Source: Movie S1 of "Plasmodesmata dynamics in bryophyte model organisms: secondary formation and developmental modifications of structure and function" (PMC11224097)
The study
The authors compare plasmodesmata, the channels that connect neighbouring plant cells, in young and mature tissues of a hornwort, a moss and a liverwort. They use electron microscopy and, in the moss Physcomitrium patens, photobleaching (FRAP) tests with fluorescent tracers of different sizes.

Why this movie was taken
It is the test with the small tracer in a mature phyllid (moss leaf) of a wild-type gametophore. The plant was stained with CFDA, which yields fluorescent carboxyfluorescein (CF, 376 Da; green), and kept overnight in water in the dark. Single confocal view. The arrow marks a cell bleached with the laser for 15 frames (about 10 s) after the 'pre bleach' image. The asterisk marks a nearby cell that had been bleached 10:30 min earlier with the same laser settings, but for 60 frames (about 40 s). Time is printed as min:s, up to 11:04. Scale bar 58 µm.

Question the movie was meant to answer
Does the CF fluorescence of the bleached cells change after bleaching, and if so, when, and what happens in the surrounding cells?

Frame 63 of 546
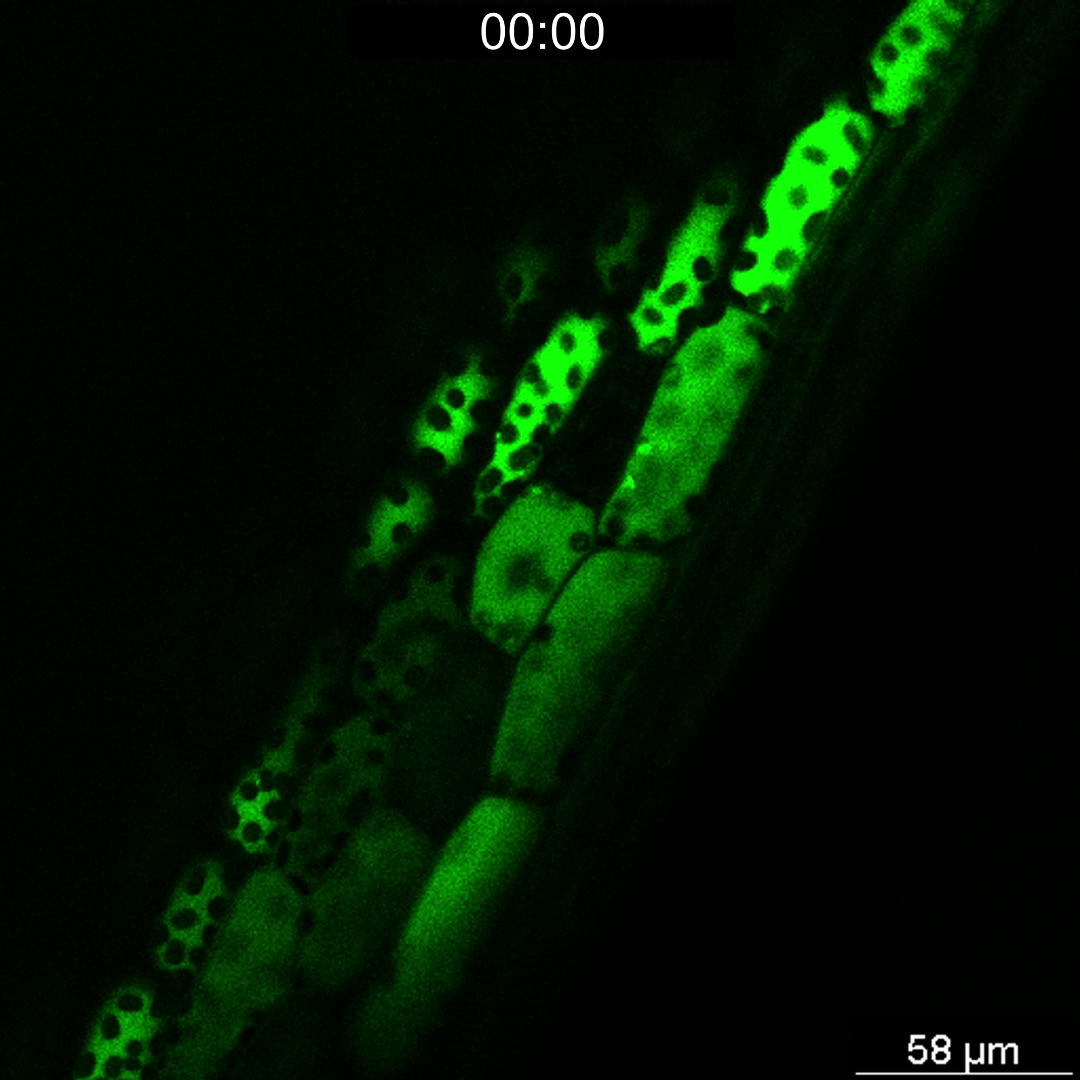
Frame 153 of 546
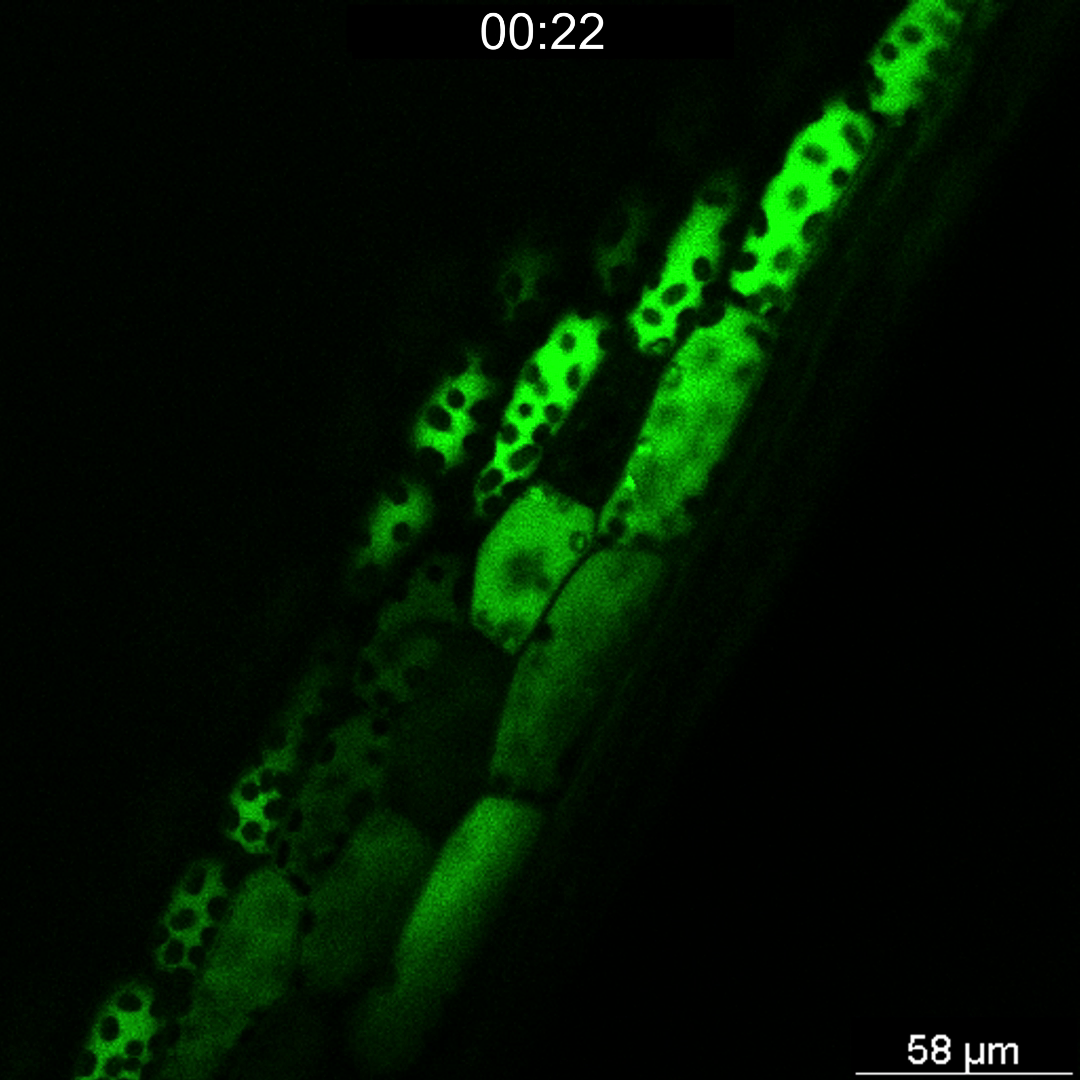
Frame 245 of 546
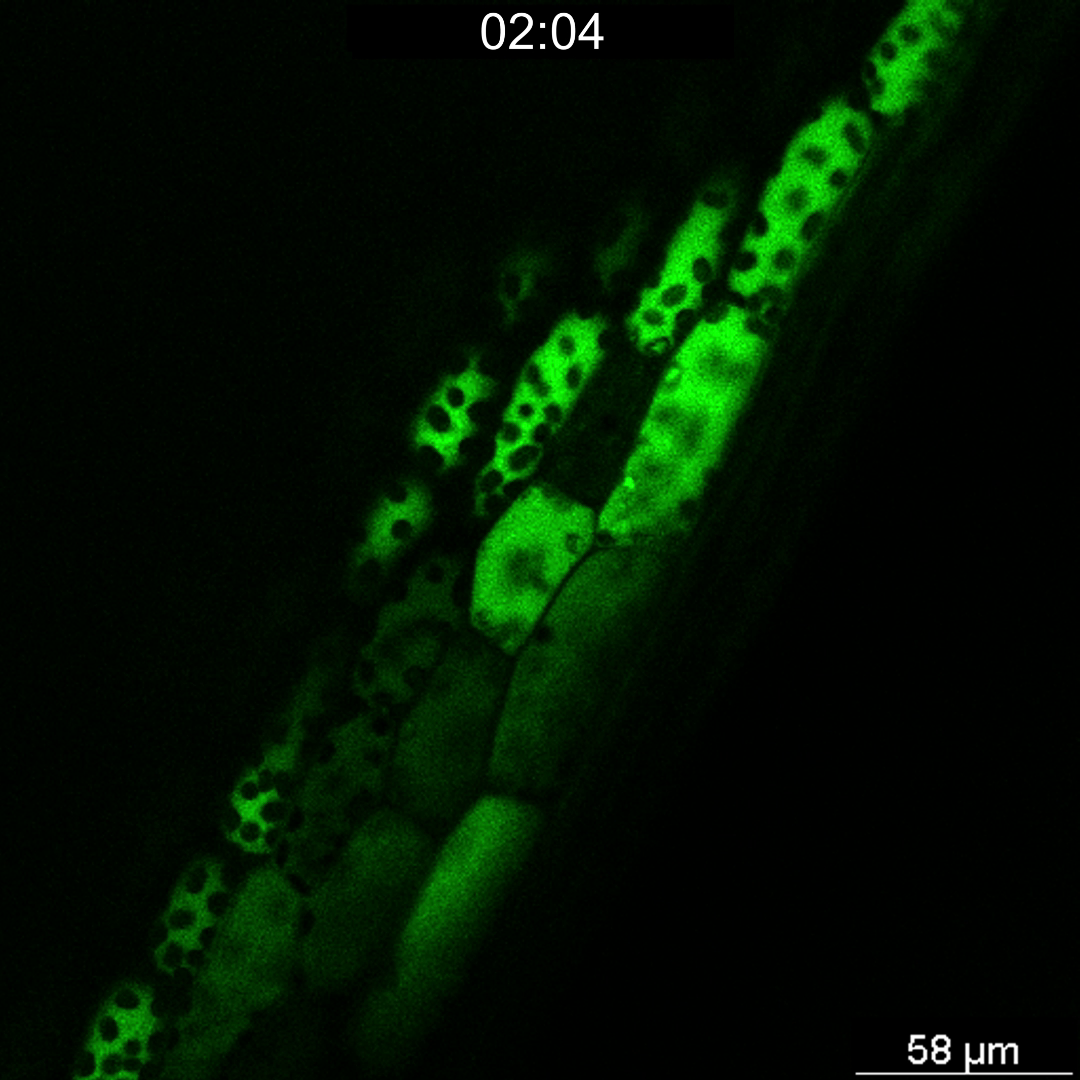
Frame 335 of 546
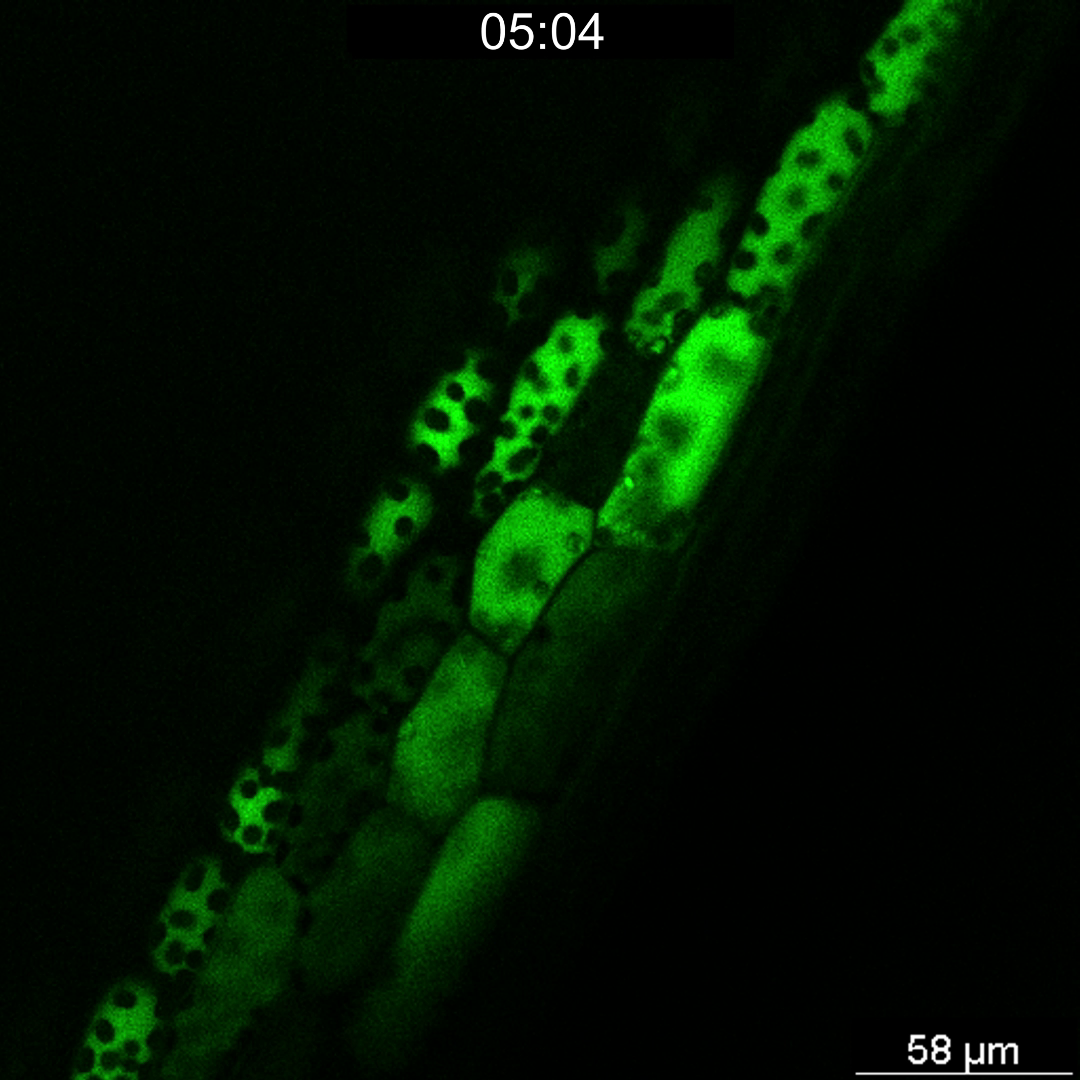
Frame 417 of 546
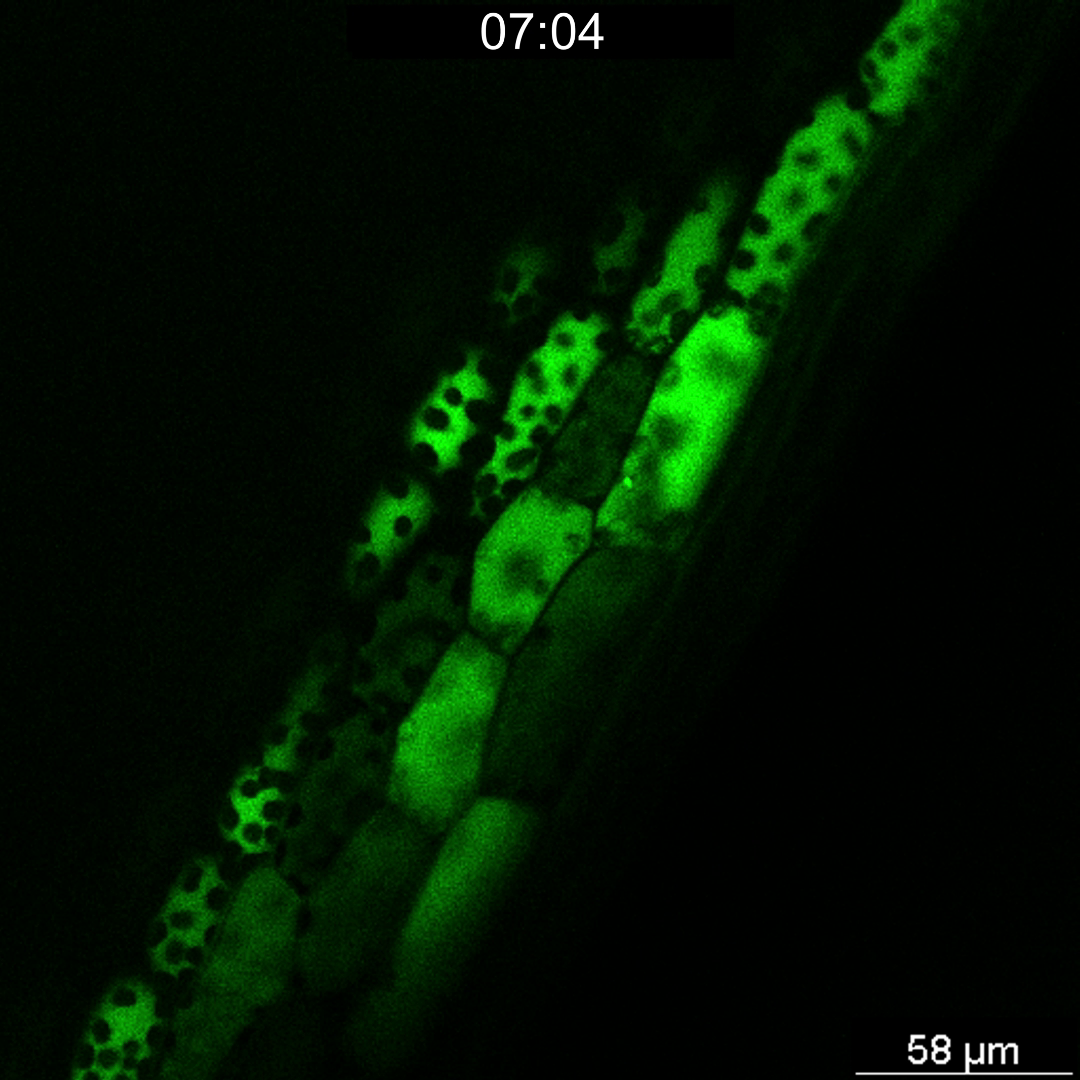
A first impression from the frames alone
Refill waits about six minutes and then proceeds quickly. Seen: the cell is nearly dark at 00:00, carries only a faint flat haze through 06:04, glows weakly at 07:04 and is close to its own pre-bleach level by 11:04. Established: diffusion through channels of constant permeability should be fastest just after bleaching, when the gradient is steepest. Inference: a block was lifted, for example wound-closed plasmodesmata reopening. Delayed tonoplast uptake, a pH change or injury recovery could also set the lag.

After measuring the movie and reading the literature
Bleached moss cell refills abruptly after six minutes
One moss leaf cell whose dye was bleached away stayed almost dark for about six minutes and then refilled suddenly; the paper already plots this delay and relates it to the bleaching settings, but what held the dye back has not been tested.

First, what is missing: no channel, callose, vacuole or pH marker was imaged, so the cause of the delay cannot be tested here. The one test of simple passive refilling that the pixels allow went against it in one of two bleached cells.

The observation itself stands. Movie S1 holds 17 distinct images. The arrowed cell falls to 6% of its pre-bleach signal, creeps to 15% within two minutes, then stays flat to 6:04. By 7:04 it has doubled to 30%, and by 11:04 it is at 94%. A weak haze plus an exponential starting near 387 s fits closely (rms 0.49, against 3.8 for a logistic and 16.8 for no lag), though one-minute sampling brackets the break only to 6:04-7:04. Nothing in the rest of the field steps at that time, and the plateau is above the display floor. Percentages are softer than timing, because several other cells differ between the pre-bleach and first post-bleach images.

The starred cell is also flat to 1:04 and then fills steeply. So two of two bleached cells switch abruptly, each at its own time. Using the caption's 10:30, the waits are about 12 and 6 min for the longer and shorter bleach. That is two cells, and the starred cell's earlier course is not shown.

A temporary block of dye supply is my leading account, at about 40%. Against it, the starred cell ends brighter than all six sampled surrounding cells (181 against 26-116). Open channels alone would not do that; dye must be concentrated in, or read brighter from, its lumen. This keeps a vacuolar uptake step (30%) and a pH effect (12%) alive, although no bright rim precedes filling. The cell below the target loses 10 grey levels in the onset minute, but hardly any in the next, when the target rises fastest, and other neighbours swing as much in small discs. I no longer count it as proof of transfer. Two of the three CFDA curves in Fig. 3d have no lag, and Movie S2 has none, with another dye and tissue.

The paper already contains the finding: Fig. 3d's green curve shows plateau and kink, the Movie S1 legend names a lag phase, and Table S6 links its length to bleach settings. Related work shows moss plasmodesmata sealed after hours of ABA and models fast closure. What remains is an unexplained lag. Useful tests are fast z-stacks, graded doses, vacuole and callose markers, and a pH-insensitive tracer.

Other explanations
1. Delayed or concentrative uptake into the lumen (tonoplast step), about 30%, raised after a check. For: the starred cell ends above every sampled surrounding cell; the right neighbour redistributes dye internally (upper part 152 to 224, lower 121 to 84). Against: no rim-first phase during the lag (edge 23 to 25, interior flat near 21), though a thin cytosolic layer beside bright neighbours could be missed; no tonoplast marker.
2. pH or other change in CF brightness, about 12%. For: CF is pH sensitive (established); it would explain overfilling. Against: gradual saturating rise; needs dye already present after a bleach to 6%. No pH probe.
3. General injury recovery without a defined gate, about 13%. Not separable here.
4. Focus, drift or display artefact, about 5%. For: pre-bleach and 0:00 images differ in other cells (topmid 40 to 65, below 148 to 100), and unbleached cells drift widely later (right of the starred cell 64 to 28), so recovery percentages are soft. Against: no field-wide step at either break.
The early haze (0-2 min) is compatible with the paper's reading, other focal planes of the same cell.

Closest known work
Nearest: PMC11224097 (source, opened): same cell, same lag, plotted and linked to bleach settings. Left as new: only the fitted break time, the starred cell's flat first minute and its rise above the surrounding cells; no mechanism.
PMC13197227 (passages opened): P. patens plasmodesmata narrowed or sealed after 17 h of ABA; no laser, minutes-scale closure or reopening in the passages read.
PMC6687729 (passages opened; abstract): model of fast mechanosensitive closure; no FRAP lag in the passages read.
PMC4237182 (passages opened): single-cell FDA FRAP in barley root, 90% laser for 10 s, recovery 0.25-10 min; no lag mentioned in the passages read.
PMC12057679 and PMC7210756: opened by keyword, no match.
Ten searches of titles and abstracts found no paper on a bleach-induced lag with sudden refilling.

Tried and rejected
Global focus or intensity step at onset: none. Display clipping: plateau well above floor. Logistic or no-lag diffusion: poor fits. Rim-first filling: not seen. One-end filling: all four quarters start in the same 60-s interval. Donor drop in the cell below as proof of transfer: withdrawn as proof after a check. Passive refilling bounded by neighbours: fails for the starred cell.

